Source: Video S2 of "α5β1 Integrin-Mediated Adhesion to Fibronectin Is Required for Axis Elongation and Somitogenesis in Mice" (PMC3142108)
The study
The authors use mice whose fibronectin (FN) carries RGE in place of the RGD motif, a major binding site for α5β1 and αv integrins, to study what this motif does in body axis elongation and somite formation.

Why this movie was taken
To compare the behaviour of the same cells on two matrices. Wild type cells from trypsinized tail buds of E9.5 mouse embryos were seeded as single cells onto a cell-free, pre-assembled 3D matrix made by FN-RGE fibroblasts on laminin-111; a companion movie uses wild type matrix. Serum replacement medium, 37°C, 5% CO2. Single grayscale panel, apparently transmitted light; no fluorescent marker is mentioned. Stated timing: one frame per 5 min for 9 h; the file has about 142 distinct images, more than this predicts, so times are approximate. No clock or scale bar; objective for this movie not given. Identified by caption and file order; a figure legend numbers the videos differently.

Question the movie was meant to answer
How do the shape, edges, movement and mutual contacts of tail bud cells on this matrix behave over time?

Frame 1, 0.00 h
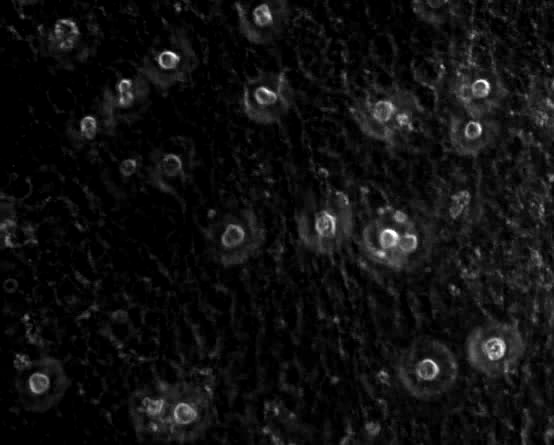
Tail bud cells are the mesenchymal progenitors that feed the elongating body axis. In the embryo they crawl through a fibronectin-rich matrix and later become epithelial as somites form. Their integrins, especially α5β1, bind fibronectin's RGD motif and couple it to actin, which normally supports spreading, protrusion and traction. Here the cells are wild type, so their receptors should be intact; it is the matrix that lacks functional RGD. The fibroblasts that built it are gone, leaving FN-RGE fibrils on laminin-111. Attachment may still be possible through laminin receptors or other fibronectin sites: in earlier work, αvβ3 could bind an isoDGR site outside the RGD loop. The experiment therefore asks what cells can still do without this motif, whether they flatten, extend stable edges, travel and hold onto neighbours.

At the start, the cells are rounded and mostly solitary, with a few touching pairs, as expected soon after trypsin dissociation and seeding. None shows a clear lamella or long process; the broad, faint rings around them are probably optical halos rather than spread cytoplasm. Some outlines are lumpy, perhaps from blebs or adhering fragments. The faintly streaked background probably includes matrix fibrils. One frame cannot reveal how firmly the cells are attached, or whether they are moving.

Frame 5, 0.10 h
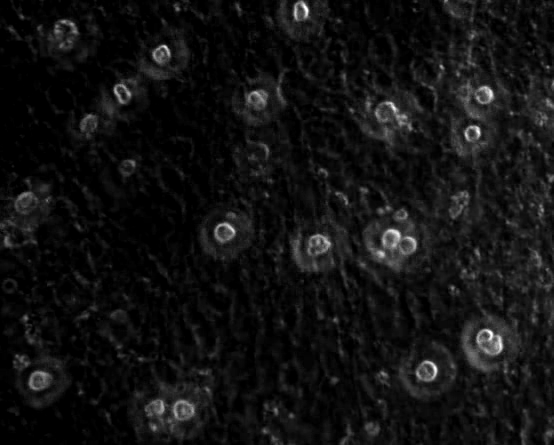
The cells remain round and weakly anchored, but their cortex is active. Near the centre, one cell pushes out a large side lobe that is later drawn back in, and the cell toward the lower right becomes distinctly two-lobed. Such rapid, rounded bulges fit blebbing, in which actomyosin pressure inflates membrane that has come loose from the cortex; actin reassembly then contracts it. Some two-lobed profiles could instead be a touching pair or a dividing cell.

Several cells shift in different directions against a fixed matrix, so neither stage movement nor one uniform current explains it. The faint cell travels several diameters within minutes, too fast for ordinary mesenchymal crawling, so it is probably drifting or rolling above the matrix. Others barely move, so attachment varies. No stable lamella appears, consistent with poor integrin engagement without RGD, though recent trypsinization could also delay spreading. The broad rings travel with their cells, supporting the halo reading.

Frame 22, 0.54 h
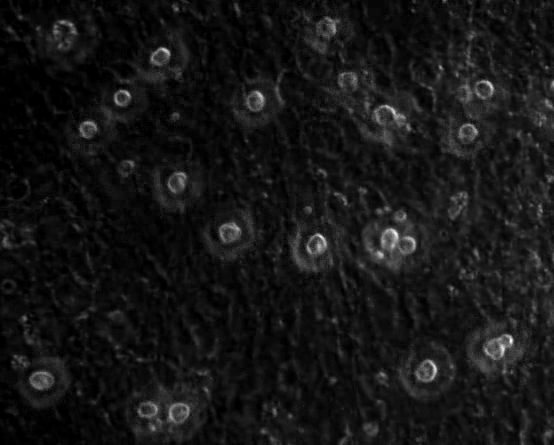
The tail bud cells still have not spread after half an hour. Their cortices keep changing shape, with outlines shifting between round, oval and angular within minutes, but no bulge becomes a lasting lamella. This fits a contractile actomyosin cortex with too little adhesion to turn its force into traction.

Attachment remains uneven. One round cell from the left edge covers about seven cell diameters at a fairly steady pace, passing a small body that stays put. The faint cell and one near the top also move, all with a rightward component. With no leading edge and neighbours nearly stationary, these are probably loosely held cells rolling or drifting in a weak current, although fast bleb-driven migration cannot be excluded.

Contacts are more durable: the central pair stays joined. The two-lobed profile at lower right keeps both lobes while reorienting, which makes a cell doublet, or possibly daughter cells, more likely than a transient bleb.

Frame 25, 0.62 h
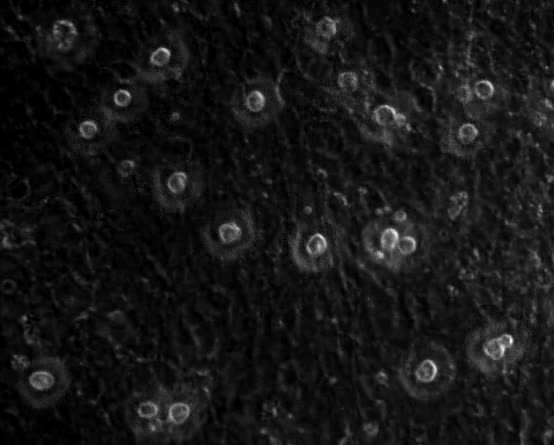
The tail bud cells show no resolvable change over this interval. They stay rounded, without lamellae or long processes, and the central pair and the two-lobed doublet toward the lower right keep their contacts. Even the cells that had just been rolling or drifting hold their positions, and the cell outlines are essentially the same.

A real pause in every cell at once is unlikely, because cortical activity and loose attachment vary from cell to cell. The file holds more images than the stated sampling predicts, so this is probably a near-repeat of the same moment. The stillness is therefore not evidence that the cortex has quieted or that adhesions have formed. The earlier reading stands: after about half an hour on matrix lacking functional RGD, these cells have not visibly turned contact with fibronectin into spreading, though slow recovery from trypsin remains possible.

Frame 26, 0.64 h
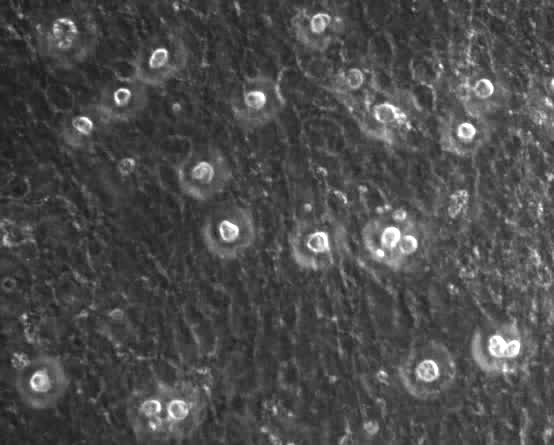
The tail bud cells are moving and deforming again, while still failing to spread, which supports reading the previous stillness as a near-repeated image. One round cell left of centre shifts more than a cell diameter rightward with no leading process, while close neighbours barely move. Two others, at the upper left and top, make smaller shifts the opposite way. These mixed directions fit loosely held cells rolling or being nudged by their own cortical contractions better than one shared current.

Cortical remodelling continues, with some outlines becoming more oval or angular, but no lamella follows. The lower-right doublet reorients: its lobes now lie side by side, look more equal in size and have a clear cleft between them. This strengthens the two-cell reading, though it cannot separate adhering cells from daughters. The central pair also stays together, so contact persists where matrix grip appears weak. The whole image brightened, so the stronger cell rims do not indicate spreading or firmer adhesion.

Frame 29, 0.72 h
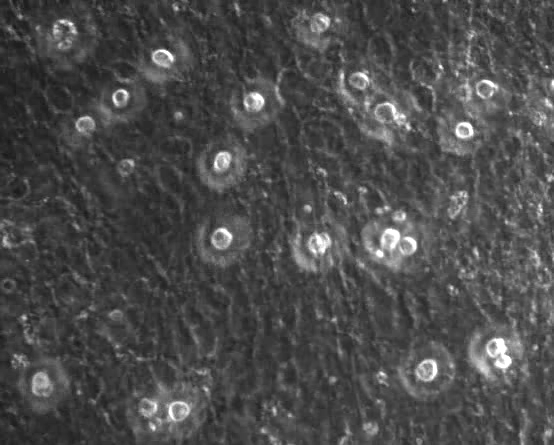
The tail bud cells keep reshaping and shifting without gaining a firm grip on the matrix. The cell left of centre travels about one more diameter in roughly its earlier direction, turning as it goes and showing no lamella. Its nearest neighbour moves the opposite way by less than a diameter while rounding up from an angular outline. A single current would not do this, so the cells are probably loosely tethered and rolling or pushed by their own contractions. The first cell's persistence keeps bleb-driven migration possible.

Near the centre, another angular cell becomes lumpy almost in place, consistent with cortical blebbing. Its corners, like its neighbour's, were therefore not the start of lasting protrusions.

In the lower-right doublet, one lobe swings partway around the other, which stays nearly still. The pivoting partner may be held mainly by cell-cell contact while the other has some matrix attachment. The central pair also remains joined.

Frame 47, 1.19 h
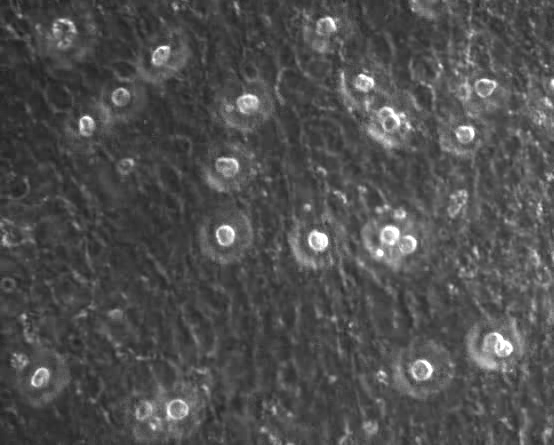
The tail bud cells are now contracting and blebbing largely in place. Over nearly half an hour the clearly followed cells make only short shifts, some of them back and forth. The two left of centre wobble by less than a diameter, which weakens the case for sustained bleb-driven migration. Attachment may have strengthened slightly, or a passing current may have eased.

The cell near the centre smooths out, forms a side lobe and rounds up again, the reversible cycle expected when cortical actin reassembles under a bleb. The upper-right cell beside fragments becomes strongly two-lobed late in the interval, though an adhering body could contribute. No outline becomes a lasting lamella, so more than an hour in, contractility is visible but spreading is not.

A small body apparently drifts rightward and lodges beside a cell above centre, probably a fragment captured by its surface rather than a new bleb. The doublet pivots again until its lobes overlap, and the central pair stays joined.

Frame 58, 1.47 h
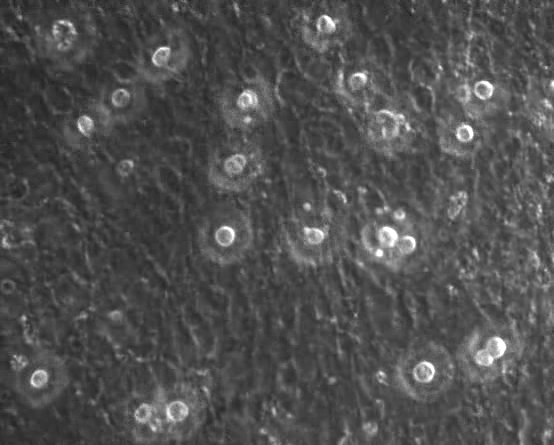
Most tail bud cells remain rounded and contractile, but a few may be starting to settle onto the matrix. The cell beside the fragments, above right of centre, first rounds into a compact body and then becomes broad and dim, with a broken outline. Losing the bright rim of a tall cell fits flattening, though swelling, early lysis or a focus change could look the same. The central cell blebs, then turns low and angular with a short point on one side. The bean-shaped cell above left of it also dims and becomes oval. Earlier corners were withdrawn, so none of these yet counts as a lasting lamella.

Other cells, including the triangular one at upper right, become round, as expected when cortical tension outweighs adhesion. The captured fragment swings from beside its cell to beneath it, suggesting a loose tether or a rotating cell surface. The doublet pivots by roughly a quarter turn and again shows two spheres with a clear cleft; the central pair stays joined. Cell-cell contact still outlasts visible spreading.

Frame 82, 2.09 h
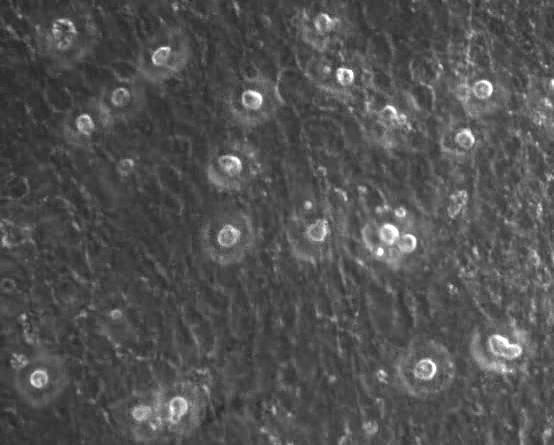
The tail bud cells are rounding and blebbing again rather than progressing to stable spreading. The cell beside the fragments, which I took as possibly flattening, draws into a bright, lobed body, then dwindles to a small, partly dim profile. Its broad shape was therefore not stable; the renewed dimming could mean damage, a second attempt at flattening or a focus change, because losing the bright rim fits all three. The bean-shaped cell regains a bright, rounded rim, while the central cell remains lumpy with only short-lived corners. These reversals suggest that actomyosin contraction still overrides weak matrix adhesion in most cells.

The captured fragment swings around its cell, separates and drifts away to the next cell over about half an hour. It was therefore only loosely tethered.

The lower-right doublet changes from two distinct spheres to a continuous, peanut-shaped outline. Adhesion may be widening their interface, though overlap or blebbing could hide the cleft. The central pair stays joined, so cell-cell contact persists without spreading.

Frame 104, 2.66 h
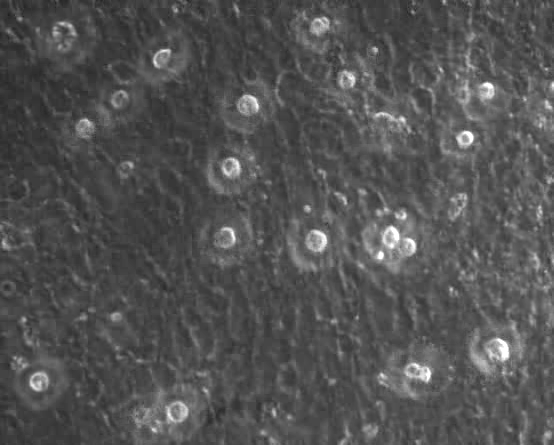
Tail bud cells are still cycling between blebbing and rounding, and two lose their tall, rounded profiles. The central cell retracts its lumps within minutes and stays a smooth sphere, as expected when cortical actin reassembles and tension wins over adhesion. The cell near the top passes through angular and two-lobed shapes before rounding, while the loose fragment moves around it and away. Neither makes a lasting lamella.

Left of the lower-right doublet, a round cell abruptly becomes two-lobed late in the interval. Blebbing is likely, but division is possible; persistent, separate lobes would favour division. The doublet itself pivots and compacts into a nearly single outline, through tighter adhesion or overlap.

The cell beside the fragments fades to a thin, beaded arc, with a faint zone about as wide as a cell still visible beside it. Near the bottom, the left cell of a neighbouring pair suddenly becomes a dim granular patch. Lysis would look like this, but so would a cell flattening into a thin, low-contrast sheet, so neither fate is settled. The central pair stays joined.

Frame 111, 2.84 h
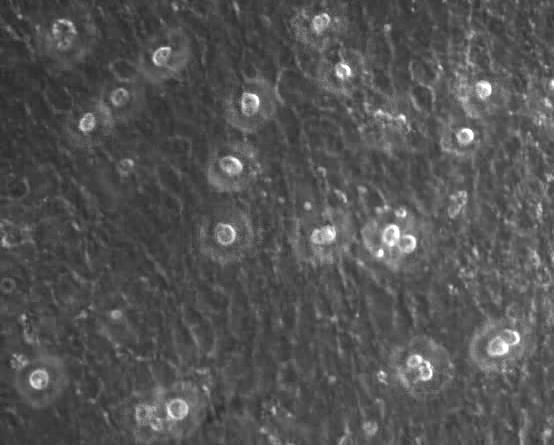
The tail bud cells remain contractile and mostly unspread, and one or two may be dividing. The central cell, a smooth sphere at the start, abruptly becomes two lobes of similar size, each smaller than the sphere, as expected if cytokinesis splits its volume. The pair then swings sideways and compacts, so a large bleb or overlap remains possible. The cell left of the lower-right doublet keeps its two lobes while pivoting, which strengthens the division reading, although one lobe turns lumpy, probably from blebbing. Division requires rounding rather than spreading, so it could proceed on this matrix.

The doublet reopens into two cells with a clear cleft and pivots again. Its earlier single outline was therefore mostly overlap, or a contact that can loosen, rather than lasting compaction.

Near the bottom, the granular patch resolves into several rounded, vesicle-like profiles, favouring damage or heavy blebbing over flattening. The cell beside the fragments stays a low, beaded profile, which could be a remnant or a cell lying thinly on the matrix. The central pair remains joined, and no clear lamella is visible yet.

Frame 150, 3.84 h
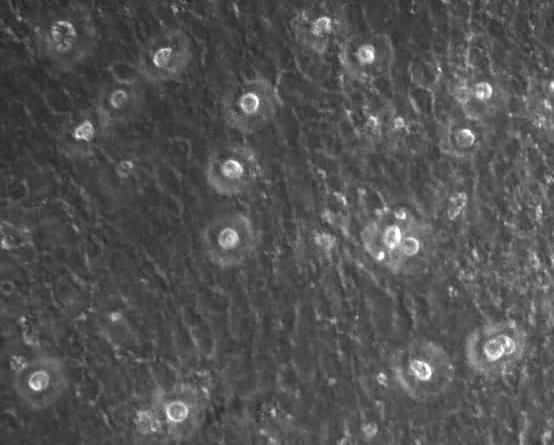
Two tail bud cells are losing their rounded form, through damage or the first real flattening. The central cell does not stay two cells: its lobes merge by 2.91 h, it turns small and angular, and by 3.20 h it is a dim granular patch. It then regains a small bright rim for about half an hour before collapsing again to a granular patch at 3.84 h. Recovery argues against simple lysis at 3.20 h, and the division reading now looks wrong. A faint patch persists just above it from about 3.2 h, perhaps debris or the tip of a thin process.

At the beaded cell beside the fragments, two small round bodies form, while a low granular zone reaching beyond the former outline keeps rearranging between 3.0 and 3.8 h. Thin, active cytoplasm would do this; disintegrating debris could too.

Other cells stay contractile. The cell left of centre turns lumpy, then rounds up again. The one near the top becomes angular and dim, shifts over a diameter within about 20 minutes, mostly in a burst, and rounds up without a visible lamella, suggesting weak, releasable attachment.

The cell left of the lower-right doublet compacts into one oval, weakening the division reading there too. The doublet overlaps and partly reopens; the central pair stays joined.

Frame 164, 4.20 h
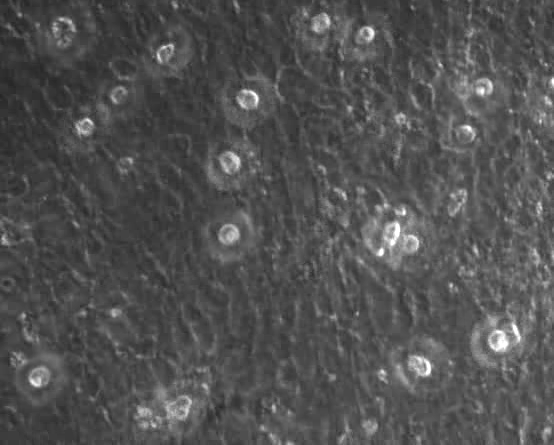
The two tail bud cells that had faded now appear to be spreading thinly over the matrix. The central cell's granular patch loses its bright body within about 10 minutes, but its place does not fall quiet. Faint paired streaks run out from it in two directions, and by 4.20 h the changing zone spans about five cell diameters. At the beaded cell, two straight edges about two diameters long appear as its small round body fades. Lysis would leave debris in place, whereas lengthening, moving edges fit thin processes. Matrix strands pulled by a hidden cell could add to them, but pulling also requires anchorage, perhaps through laminin or non-RGD sites.

Most others stay contractile. Near the bottom, the right cell of the neighbouring pair stays a smooth sphere until late, then within minutes turns dim, angular and lumpy, probably from strong blebbing. The lumpy cell at left rounds up. The cell near the top moves up to about one diameter in two steps, briefly turning angular between them.

The doublet pivots upright, compacts, then separates into a round cell and a narrow, angular partner still touching it. The central pair stays side by side.

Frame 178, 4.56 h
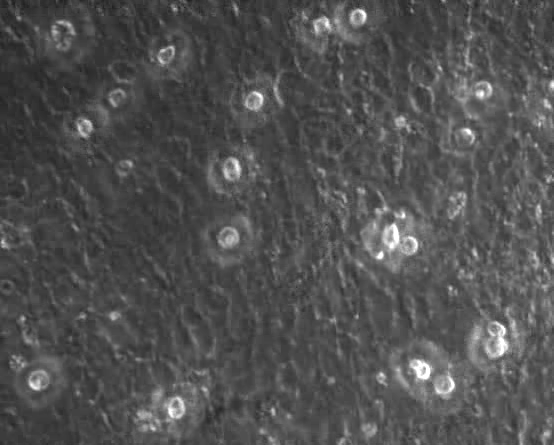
The central cell and the one beside the fragments keep extending thin edges, while most tail bud cells still contract and round up without gaining grip. At each site, narrow bands two or more cell diameters long remain and shift slowly between images. Persistence fits anchored processes better than debris, though taut matrix strands could contribute.

The right cell of the neighbouring pair near the bottom, which I thought probably blebbing, regains a bright, smooth rim within about 10 minutes and keeps it. The doublet's narrow, angular partner also rounds up, then pivots around its companion, so its edge was not a lasting protrusion.

A round cell enters from below and covers about three diameters in roughly 10 minutes, ending beside the lumpy cell left of the doublet. It shows no leading lamella, so it is probably rolling or drifting; whether the two adhere is not yet clear.

The cell near the top shifts about one diameter and comes to lie beside another cell, which turns lumpy and then rounds again. The cell above centre passes through lumpy and oval shapes before compacting into a smaller sphere. The central pair stays side by side.

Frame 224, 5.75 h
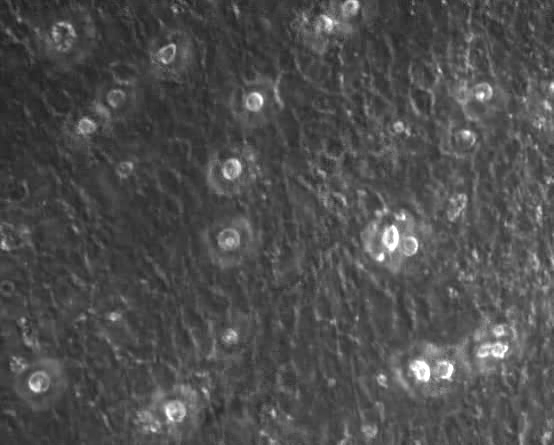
Two kinds of behaviour now coexist: thin spreading near the central pair and contraction without spreading elsewhere. At the former central cell's site, a narrow edge pointing away from the pair lengthens to over three cell diameters by 5.21 h and holds, with a second, fainter one diverging from it. Edges lasting an hour or more fit anchored processes, although taut matrix strands may contribute.

In the lower-right doublet, the cells overlap, then one becomes hourglass-shaped. By 5.16 h it is a bright, angular bar, and it stays elongated for over half an hour before looking two-lobed again. The bar has no thin edge, so sustained blebbing or division fits better than spreading. Its partner becomes small and lumpy, perhaps from damage.

The cell that rolled in from below closes up to its neighbour, turns broad, dim and granular, then compacts beside it, suggesting weak adhesion, though a narrow gap remains possible. Another small cell enters from below and travels about six diameters in 20 minutes, as fast as the early drifters, so it is probably carried.

The cell near the top, which had moved about three diameters upward since 2.9 h, rests beside its neighbour and then starts to leave the field. The central pair hardly changes.

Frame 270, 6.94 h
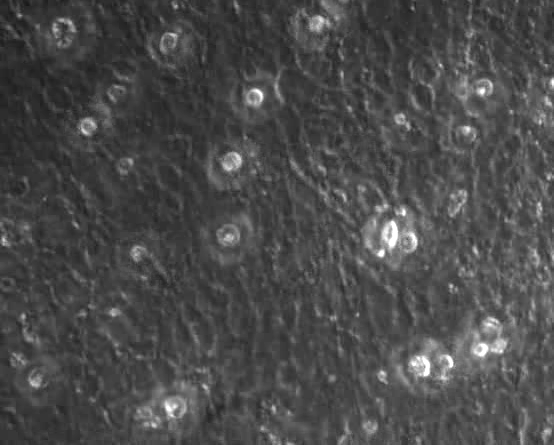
The small tail bud cell that drifted in from below slows and now moves in a way that fits weak attachment. It still covers almost two diameters in the first six minutes, nearly stops until about 6.1 h, then moves toward the upper left at roughly a third of its entry speed, covering about five diameters by 6.94 h while its neighbours barely move. Crawling is possible, but it keeps the direction in which it was carried in and shows no clear lamella, so slow rolling against weak tethers also fits.

Near the central pair, the thin edge from the former central cell reaches the pair and becomes a nearly straight band about five cell diameters long by 6.7 h, while the edges from the cell beside the fragments also shift toward the pair. Long, mobile but lasting edges argue for traction on this matrix by at least these cells.

In the lower-right doublet, the elongated bar splits into two small round bodies by 6.73 h. This favours late division or two overlapped cells over anchored spreading, though fragmentation is possible. The partner I thought damaged regains a larger, rounded outline.

At lower left, a round cell loses its bright rim, perhaps through blebbing or early damage. Most cells remain rounded.

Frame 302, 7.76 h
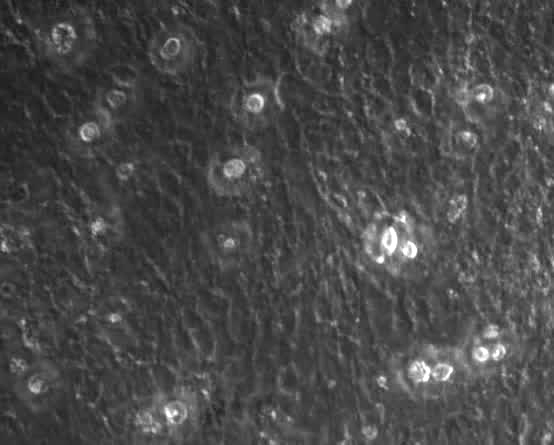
The thin processes reach the central pair, while most other tail bud cells stay rounded. The long edge from the former central cell persists at four to five cell diameters, and a second, steep edge from the cell beside the fragments extends to about three diameters and touches the pair's surroundings by 7.40 h. Over the same period one pair cell dims, then becomes smaller and brighter beside its partner. Contact or pulling by the arriving process could cause this, but a bleb cycle would look the same; either way, my suggestion that the pair was inactive looks wrong.

The small moving cell travels about three diameters further toward the upper left, mainly between 7.07 and 7.35 h, then nearly stalls and turns granular and angular. Without a clear lamella this could be weak attachment, blebbing or early damage.

Left of the central pair, the lower of two round cells abruptly shrinks to a small bright body by 7.63 h, probably through death or collapse. The cell that rolled in beside the lumpy cell fragments in outline, almost fades at 7.35 h, then compacts again, consistent with strong blebbing and cortical recovery.

In the doublet, the split bar's two parts persist as similar spheres, favouring two cells or late division over fragmentation; their partner dwindles.

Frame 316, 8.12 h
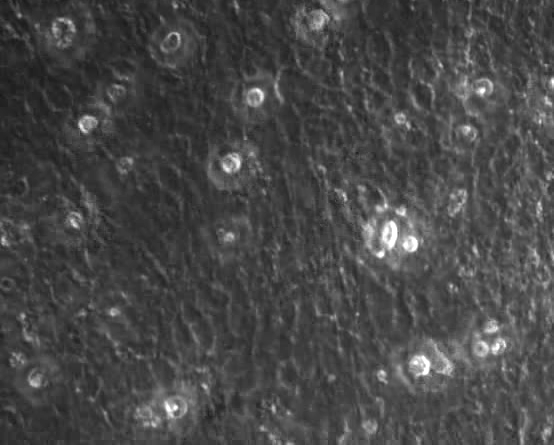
The small moving tail bud cell resumes travel and regains a rounded, bright rim, so the early damage I suggested now looks unlikely. It covers about one to two diameters leftward, mostly after 7.89 h, while its neighbours hold their places. Intermittent movement without a clear lamella suggests weak, transient grip, perhaps through laminin or non-RGD sites, or slow rolling.

Near the central pair, the long straight edge that had lasted since about 5.2 h is still several diameters long at 7.87 h, but by 8.12 h it is shorter and activity concentrates around the pair. This fits a thin cell shortening one process and gathering toward its neighbours, although release of a stretched matrix strand could look similar.

The cell that rolled in beside the lumpy cell becomes knobbly by 7.89 h, dims and turns granular, then by 8.12 h is a broad, low, triangular profile with an irregular thin edge. This may be flattening, but it arises within minutes of blebbing, and this cell has broadened and recompacted before, so a large bleb or early lysis is at least as likely.

The cell near the top rounds up, then turns broad and dim again. Most other cells remain unspread.

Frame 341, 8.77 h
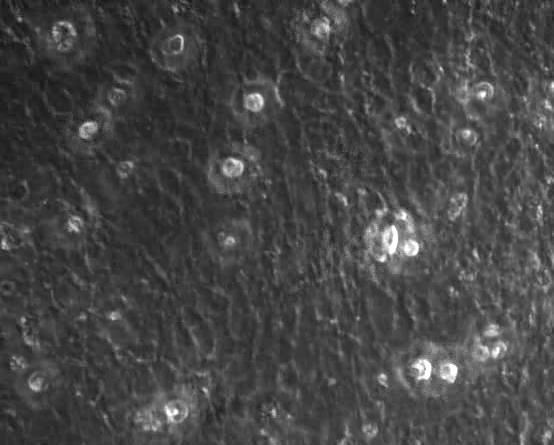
The tail bud cell beside the lumpy cell pulls its broad profile back in, so contraction is again winning over spreading there. Its triangular outline turns granular by 8.23 h, becomes irregular and pointed, then compacts into a bright round body by 8.48 h. It broadens once more at 8.66 h and rounds up by 8.77 h, leaving a narrow gap from its neighbour. The possible flattening and early lysis I raised at 8.12 h now both look less likely than repeated blebbing with cortical recovery, perhaps with brief, weak attachment.

Around the central pair, the thin cells stay active: the long straight edge is gone, but shorter edges keep shifting beside the pair and one thin strand still points away from it. Spreading here is therefore dynamic and reversible.

The cell near the top alternates between compact and broad, dim states, and the small moving cell makes no further progress. The three-body cluster stays together. In the companion movie on wild type matrix, several cells are already spread with long processes in the first image, whereas here only about two did so, after hours, which fits weakened but not absent grip without RGD.

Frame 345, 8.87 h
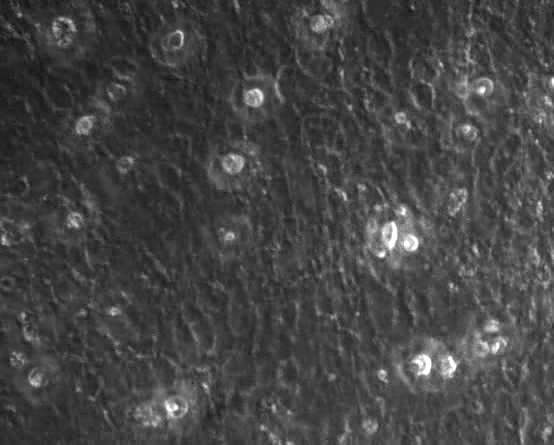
The rounded tail bud cells change little, with contractile cortices and no stable spreading among them. Beside the lumpy cell, the neighbour that had just rounded up loses part of its smooth bright rim and becomes granular and crescent-edged by 8.87 h, with a narrow gap still between them. This fits another bleb cycle rather than new adhesion. The cell near the top broadens into an oval with a side lobe, again without a thin leading edge.

At left, the small moving cell stays where it was once the upward shift of the whole field is discounted, so its movement has paused and any grip or drive is intermittent. The central pair and the three-body cluster keep their arrangement, and most other cells barely change.

Two responses have therefore emerged over nearly nine hours. Most cells kept contracting without lasting lamellae, consistent with poor integrin traction where fibronectin lacks RGD. Two cells near the central pair instead seem to have flattened into thin, mobile processes from about 4 h, so the matrix still offers some grip.

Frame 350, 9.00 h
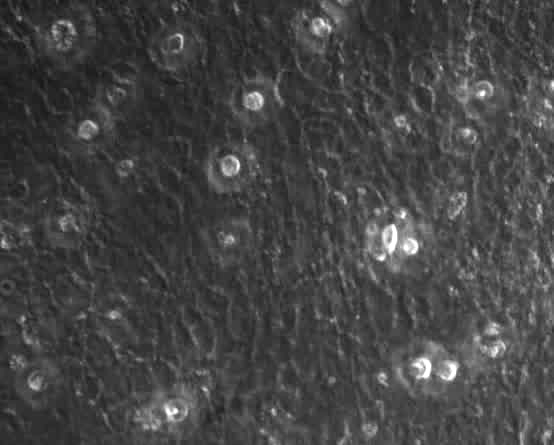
The rounded tail bud cells finish by rounding up again, so cortical tension is still winning over matrix grip in most of the field. The cell beside the lumpy cell, granular and crescent-edged at 8.87 h, is compact with a bright rim by 8.95 h and stays so, which supports the bleb-cycle reading. The angular cell at upper left, the granular one above left of the central pair and the side-lobed cell near the top also become rounder over the same step, as expected when actin reassembles under a bleb and contracts it.

The small moving cell at left does the opposite: it dims, broadens and shifts leftward by about half a diameter. Weak flattening, blebbing or damage could each explain that.

In the three-body cluster, the lower two bodies now share one rounded outline, through overlap or rounding of one lobed cell, so separate cells after a late division are less certain. The central pair stays side by side, with faint thin edges still visible around it. By 9 h no rounded cell has built a stable lamella; only the two thinly spread cells near the pair seem to have lasting processes.

